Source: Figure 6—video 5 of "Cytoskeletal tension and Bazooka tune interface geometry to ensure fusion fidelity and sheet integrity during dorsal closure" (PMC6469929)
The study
In dorsal closure, two flanks of the embryonic epidermis meet and fuse at the dorsal midline. The authors use live confocal imaging, genetic perturbations and laser cuts to ask how the flanks are matched and joined, and what cytoskeletal tension and the polarity protein Bazooka (Par3) do.

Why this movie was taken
To examine Bazooka at a discontinuity made by laser. Living embryos overexpress GFP-tagged Bazooka (enGal4>UAS Baz GFP) only in the engrailed stripes (posterior segment compartments). The signal is Baz GFP in a colour scale; brighter presumably means more. A linear cut was made across one stripe (segment A2 or A3), a row ventral to the dorsal-most epidermal cells. Per the caption, the left two panels were cut before midline fusion and the right one after. Not all panels show an image at once (two in the first frame, one in the last); why is unsure. Dorsal view, anterior left. Projections, four 3D frames per minute; printed clock 0 to 64.50 min. Scale bar 10 µm. Added arrows are the authors' marks.

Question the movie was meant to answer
How do Baz GFP and the cells of the stripe behave after a laser cut, before or after midline fusion?

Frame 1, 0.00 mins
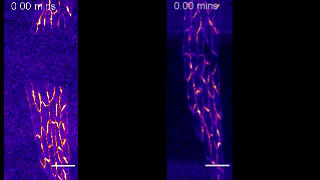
During dorsal closure, two epidermal flanks are drawn over the amnioserosa, an extraembryonic tissue, and fuse at the dorsal midline. From other work, amnioserosa contraction, an actomyosin cable at the leading edge and, late on, zippering by actin protrusions drive this (PMC5339884). Bazooka (Par3) is a junctional scaffold known to be missing from the free leading edge of the dorsal-most cells, where the cable and protrusions form. The laser cut tests whether a new discontinuity, away from the natural edge, makes neighbouring cells reorganise Bazooka and behave like a leading edge, and whether this depends on fusion.

In the pre-fusion embryo, the stripe's two halves still face each other across about 20 µm of tissue that does not express Baz GFP, presumably amnioserosa. The dorsal-most cells are stretched dorsoventrally. Baz GFP lines their lateral contacts and curved ventral ends, but no line caps their dorsal ends, consistent with Bazooka being excluded there. In the fused embryo, the stripe runs on as one continuous file. A transverse Baz GFP line crosses it with one row of elongated cells on each side, so it is probably the midline seam, where two formerly bare edges have become a Bazooka-lined contact. I see no unmistakable cut in either stripe, so this may be the state just before or immediately after ablation.

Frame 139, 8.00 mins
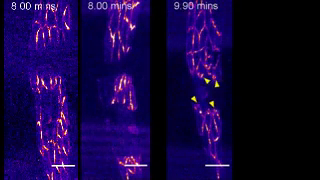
Cutting the stripe releases tension along the dorsoventral axis, and the cells on either side recoil within minutes, confirming that the first frame was before ablation. In the fused stripe, cut between about 1 and 2.6 min on its own clock, the gap widens to roughly 16 µm by 4.6 min, then narrows to about 10 µm. Fast recoil followed by partial narrowing suggests elastic release, with wound contraction perhaps beginning. Baz GFP at both margins sits in spots at the ends of lateral contacts (authors' arrows) rather than in a continuous line along the wound, resembling the natural leading edge. Whether it was actively removed is unclear, since the cut also destroyed the partner cells.

In the second unfused embryo, cut at about 3 min on its clock, the dorsal-most cells spring dorsally: their leading edge moves about 7 µm in under 2 min, probably pulled by an amnioserosa now unopposed from behind, and the gap opens to about 20 µm. Dimming near 5 min reverses, so focus is likelier than Bazooka loss. In the first, cut at about 4.5 min, the edge moves only about 3 µm. Its wound is a hole inside the stripe: labelled cells stay continuous along the posterior side, and more faintly along the anterior side, so some load-bearing contacts survive.

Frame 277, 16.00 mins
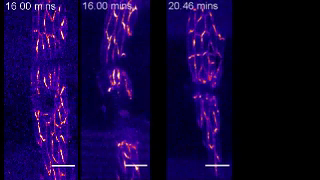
Wound repair now replaces recoil, most clearly in the fused embryo, where the gap narrows from about 10 to 5 µm by roughly 16 min on its own clock and then changes little. In other embryonic wounds, an actomyosin purse-string and protrusions drive this (PMC3994776), and probably do so here. Baz GFP keeps its spots at the ends of lateral contacts (arrows at 16.83 min). On one margin they now sit closer together, almost linked, so exclusion from the wound face looks incomplete, or the cells have narrowed and crowded their contacts.

In the unfused embryos, dorsal closure continues despite the cut: the flanks' separation falls from about 12 to 5 µm in one and from 6 to 2.5 µm in the other. In the first, the wound roughly halves in length as its ventral margin moves dorsally, and the dorsal-most cells re-elongate, presumably stretched by the advancing edge. From about 13 min a transverse Baz GFP bar lies along the ventral margin of this hole. It may be a contact with a surviving neighbour, or a face from which Bazooka is not excluded. In the second, both margins travel dorsally together, so the wound stays near 20 µm. Neither pair of flanks has visibly joined Baz GFP contacts.

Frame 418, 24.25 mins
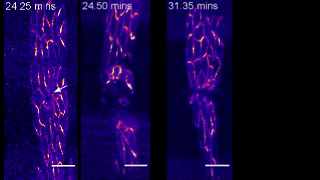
The wound in the first unfused embryo seals. Its hole, about 7 µm long and 6 µm wide at 16 min, shrinks on all sides and is filled by about 22 min; by 24.25 min the cells abut with no gap (authors' arrow). The Baz GFP bar along its ventral margin breaks up by about 18 min. Cells flanking the hole anteriorly and posteriorly, probably never cut, close in around the meeting point and carry most of the Baz GFP beside it. No continuous line marks the seam, so a mature junction across it is not evident.

In the other unfused embryo the ventral margin now advances dorsally by about 8 to 9 µm while the dorsal margin barely moves, cutting the wound to roughly 13 to 14 µm. Baz GFP along that ventral margin breaks into separate patches, consistent with its loss from the free face or with cells reshaping. Two lateral contacts in its dorsal-most cells join dorsally into an arch, perhaps because the cell between them narrows as the flanks nearly touch.

Repair has stalled in the fused embryo, whose gap stays about 5 µm for these 11 min; its opposed Baz GFP spots have not visibly joined.

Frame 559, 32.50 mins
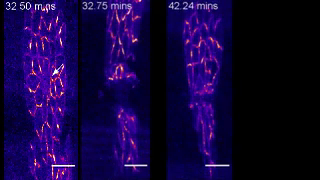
Cells around the healed cut in the first unfused embryo now show clearer Baz GFP outlines. A polygonal cell anterior to the meeting point and a pair posterior to it become nearly closed shapes by 32.50 min. These cells flanked the hole and were probably never cut, so their outlines do not show that contacts from the two margins have joined; at the meeting point itself (arrow) Baz GFP stays faint and diffuse. The flanks also appear to meet: a faint transverse Baz GFP line replaces the midline gap, consistent with Bazooka returning where two free edges become a junction. The line appears within one 15-second step, at 32.25 min, as the whole stripe jumps and brightens, so a new focal plane probably revealed it rather than caught it forming.

In the other unfused embryo, the ventral margin advances another 5 µm or so, while the dorsal margin draws level. Baz GFP remains in separate spots on both faces, as expected of unjoined edges.

The fused embryo's repair remains stalled, its gap still near 5 µm. Dorsal-margin spots crowd into an almost continuous band, but none bridge the wound.

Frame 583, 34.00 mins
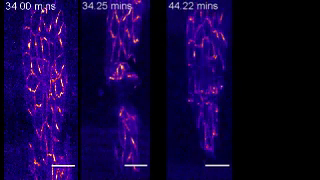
Over these 90 seconds repair barely advances in the unfused embryos. In the first, the cells beside the healed cut keep their Baz GFP outlines, and the faint transverse line at the midline persists. That persistence supports a real contact between the flanks, though not a time for its formation; Baz GFP at the wound's meeting point remains faint. In the second, the wound stays near 12 µm with separate Baz GFP spots on both faces, so its cells have not begun to reconnect. Just dorsal to the arch in its dorsal-most cells, a separate faint transverse Baz GFP line begins to show where the two flanks approach, possibly their first junction.

The fused embryo's cells hold their positions until 43.89 min on its clock; then, within one 20-second step, the stripe shifts, many Baz GFP contacts dim and the wound looks narrower. Tissue-wide change this abrupt suggests embryo movement or a new focal depth, not sudden closure or Bazooka loss. Faint Baz GFP strands now seem to span the gap between the opposed spots. They may be early contacts between the margins, previously out of view, but whether junctions are forming needs later frames.

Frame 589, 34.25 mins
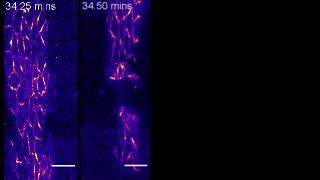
Nothing in this 15-second step points to active remodelling. In the first unfused embryo, the whole stripe moves about 8 µm anteriorly at once. The cells beside the healed cut and both flanks travel together and keep nearly the same spacing. Cell crawling or wound contraction could not do this so fast or so evenly, so the embryo probably rolled or twitched, or the field was reset. The tissue's coherence fits a sealed cut, but it doesn't test junction strength, since a rigid shift would carry unjoined cells too. One cell beside the seam now shows an almost complete Baz GFP ring where its outline was open before. A slightly different focal plane explains that better than sudden junction assembly.

The second unfused embryo keeps its roughly 12 µm wound, with unbridged Baz GFP patches on both faces.

The fused embryo's panel is now blank after 44.22 min, so whether its faint strands become junctions stays open.

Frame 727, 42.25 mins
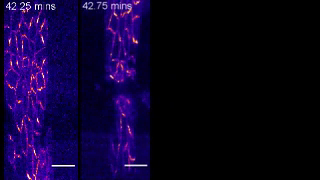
The second unfused embryo's flanks join at the midline while its wound, farther ventrally, is still open. A transverse Baz GFP line just dorsal to the arch is clear by about 37 min and stronger by 41 min, and the opposite flank's long lateral contacts come to end on it. Bazooka thus reappears where two free edges meet, as at the midline seam of the authors' uncut embryos.

The wound closes again, halving from about 12 to 6 µm in 8 min. The dorsal-margin cells first bulge ventrally by 1 to 1.5 µm, then hold, while the ventral margin advances dorsally by 4 to 5 µm. The dorsal-most cells are probably now anchored against the opposite flank, so the more mobile ventral epidermis does most of the travelling. A contractile cable or protrusions could drive this, but neither is labelled. Baz GFP on the dorsal face, partly lying in bars along the wound, resolves into separate spots (arrows at 36.00 min), and the ventral face becomes a rounded dome with spots at its shoulders. Both faces thus look more like a free leading edge, through Bazooka loss or cells rounding their ends. No Baz GFP bridges the gap yet.

In the first embryo, the round cell beside the seam becomes angular, with Baz GFP strongest ventrally. Neighbours may be pulling on its contacts, though focus may contribute.

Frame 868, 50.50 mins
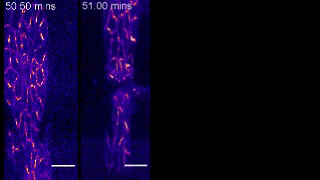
Wound closure in the second unfused embryo slows to a creep: the gap falls only from about 6 to 4.5 µm in 8 min, again mostly through dorsal advance of the ventral margin. Crowded, blunt margins probably have less room to contract, or tension across the stripe now resists further movement. Baz GFP remains in shoulder spots on the ventral face and separate dots on the dorsal face, so opposed contacts are still unjoined. A faint Baz GFP-bearing structure posterior to the stripe moves anteriorly along the wound, its bright spot travelling 4 to 5 µm from about 46 min. It could be displaced epidermis drawn in as the wound also shortens lengthwise, or a blood cell carrying debris.

In the first embryo, cells beside the seam shift dorsally by about 1.5 µm and those farther ventral by about 2 µm, against 1 µm or less in the opposite flank, so the sheet is probably still compacting toward the midline. The angular cell keeps its ventral Baz GFP border. The longer cell beside it, just ventral to the seam, shows a clearer outline by about 49 min, ending in a Baz GFP cup already present before this interval; remodelling or focus could explain that.

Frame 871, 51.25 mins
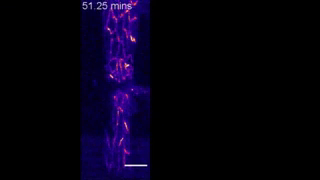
The second unfused embryo's wound holds still across this 15-second step on its clock. Both margins keep their places about 4.5 µm apart, and the opposed Baz GFP spots remain unbridged. Slightly weaker Baz GFP in several dorsal-margin contacts is within frame-to-frame flicker, so it is not evidence of Bazooka loss.

The bright spot in the faint structure posterior to the wound shifts about 1 µm anteriorly while the epidermal margins stay put. If real, such independent motion favours a migrating blood cell carrying debris over epidermis drawn in by wound contraction, but one step cannot settle it.

The first embryo's panel is now blank, so its record ends with a sealed hole ringed by cells with Baz GFP-lined contacts, and without a distinct Baz GFP junction at the meeting point itself. The remaining embryo, at a similar time after the start of its clock, has still not joined its margins. The two cuts are not equivalent: the first left labelled cells bridging the stripe beside the hole, while the second severed all labelled contacts, which may explain the different pace.

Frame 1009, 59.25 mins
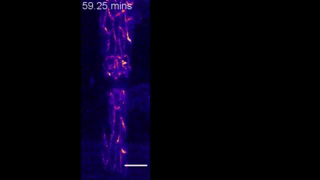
Repair in the remaining unfused embryo stalls. The gap stays about 4.5 µm for 8 min, as both margins shift dorsally together by 1 to 1.5 µm and the whole stripe drifts slightly anteriorly. Because the dorsal margin moves away as fast as the ventral one follows, closing forces may be balanced by tissue tension, or unlabelled material in the gap may couple or obstruct the faces. Opposed Baz GFP spots still do not bridge it, so no junction is evident.

The dorsal-margin cells keep reshaping. Two parallel Baz GFP contacts among them draw together dorsally by about 53.75 min and become hard to separate, while the transverse midline line dorsal to them flattens. A cell between them is probably narrowing under crowding, though focus could contribute.

The moving bright spot reaches the ventral margin's posterior shoulder by 53.75 min but does not stop there. It passes the shoulder and shifts ventrally along the stripe's posterior side, about 5 µm beyond it by 59.25 min. Travel past a stationary margin suggests something carried over or beside the epidermis, such as debris or a blood cell, rather than a wound-edge contact, though its origin remains unsettled.

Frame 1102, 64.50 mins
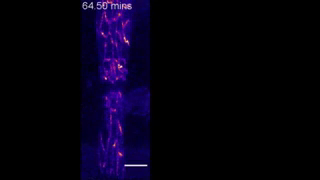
The last wound stays unsealed: the facing margins remain about 4 µm apart, narrowing by well under 1 µm in 5 min. Both sides and the opposite flank drift anteriorly and ventrally together, so the tissue or embryo moves as one and little active repair is visible. Baz GFP stays in shoulder spots on the ventral face and separate spots on the dorsal face, none bridging.

Dorsal to the wound, the midline line of Baz GFP straightens and is nearly continuous by 63.75 min, with the opposite flank's long lateral contacts ending on it. Bazooka has therefore probably returned where two free edges joined, but not along the unjoined wound faces in the same stripe, suggesting that contact, rather than time alone, restores it.

Of the three cuts, only one pre-fusion cut visibly sealed, and it was the one that left labelled cells bridging the stripe. Unlabelled actomyosin and differences in cut extent or damage leave the cause of the stalls open.

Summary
In dorsal closure, two epidermal flanks fuse over the amnioserosa. From other work, amnioserosa contraction, an actomyosin cable and zippering drive this (PMC5339884). Baz GFP initially lined lateral contacts of the dorsal-most cells but not their free dorsal ends; in the fused embryo a transverse line probably marked the midline seam.

Cutting a stripe released dorsoventral tension. In the fused embryo the gap opened to about 16 µm by 4.6 min on its own clock, narrowed to about 5 µm by roughly 16 min, then hardly changed. Its last frames, to 44.22 min, hint at strands across it.

Both unfused embryos kept drawing their flanks together despite the cut. In the first, the cut left a hole inside the stripe with labelled cells bridging beside it; it filled by about 22 min, and a midline line was visible from 32.25 min. In the second, the cut severed all labelled contacts, and the leading edge sprang about 7 µm dorsally. Mainly the ventral margin then advanced, reducing the gap from about 20 µm at 16 min to 4.5 µm by 51 min. It was still about 4 µm wide at 64.50 min, although the flanks had formed a Baz GFP-lined seam just dorsal to it, clear from about 37 min.

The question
The movie answers partly. Cells beside the cut recoil, then approach each other. While the faces remain apart, Baz GFP sits mostly in spots at the ends of lateral contacts, as at the natural leading edge (31.35 min, fused; 24.50 to 64.50 min, second unfused). A transverse bar along the first wound's ventral margin at about 13 to 17 min is an exception, and may be a contact with a surviving neighbour. Around the sealed hole, Baz GFP outlines belong mainly to flanking cells; a new junction at the meeting point is not clearly seen.

Cuts before and after fusion gave similar margins, but with two and one embryos any effect of fusion is unresolved. Active Bazooka removal is unproven because cutting destroys partner cells, and crowded dorsal-margin signal suggests incomplete exclusion.

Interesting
1. The two wound faces differ. The dorsal margin crowds Baz GFP into closely spaced spots or bars (31.35 and 34.50 min), while the ventral margin of the second unfused embryo does most of the travelling. The short strip of cells beside the midline may be compressed or anchored. Moderately sure of the pattern, unsure of the cause. Test: image myosin and membrane together, and recut each face to compare recoil.

2. Two pre-fusion cuts had different outcomes: the hole bridged by labelled cells filled by about 22 min, while the complete cut stayed open near 4 µm. Surviving cells may help draw the margins together, but damage and residual tension also differ. Sure of the difference, unsure of its meaning. Test: graded partial and complete cuts with actin and membrane markers.

3. In the second unfused embryo, Baz GFP lines the midline where flanks meet but not the wound faces a few cell widths away (37 to 64.50 min). Contact with a partner may be what restores it. Moderately sure of the pattern. Test: follow junctional E-cadherin and Bazooka together as flank and wound edges touch.

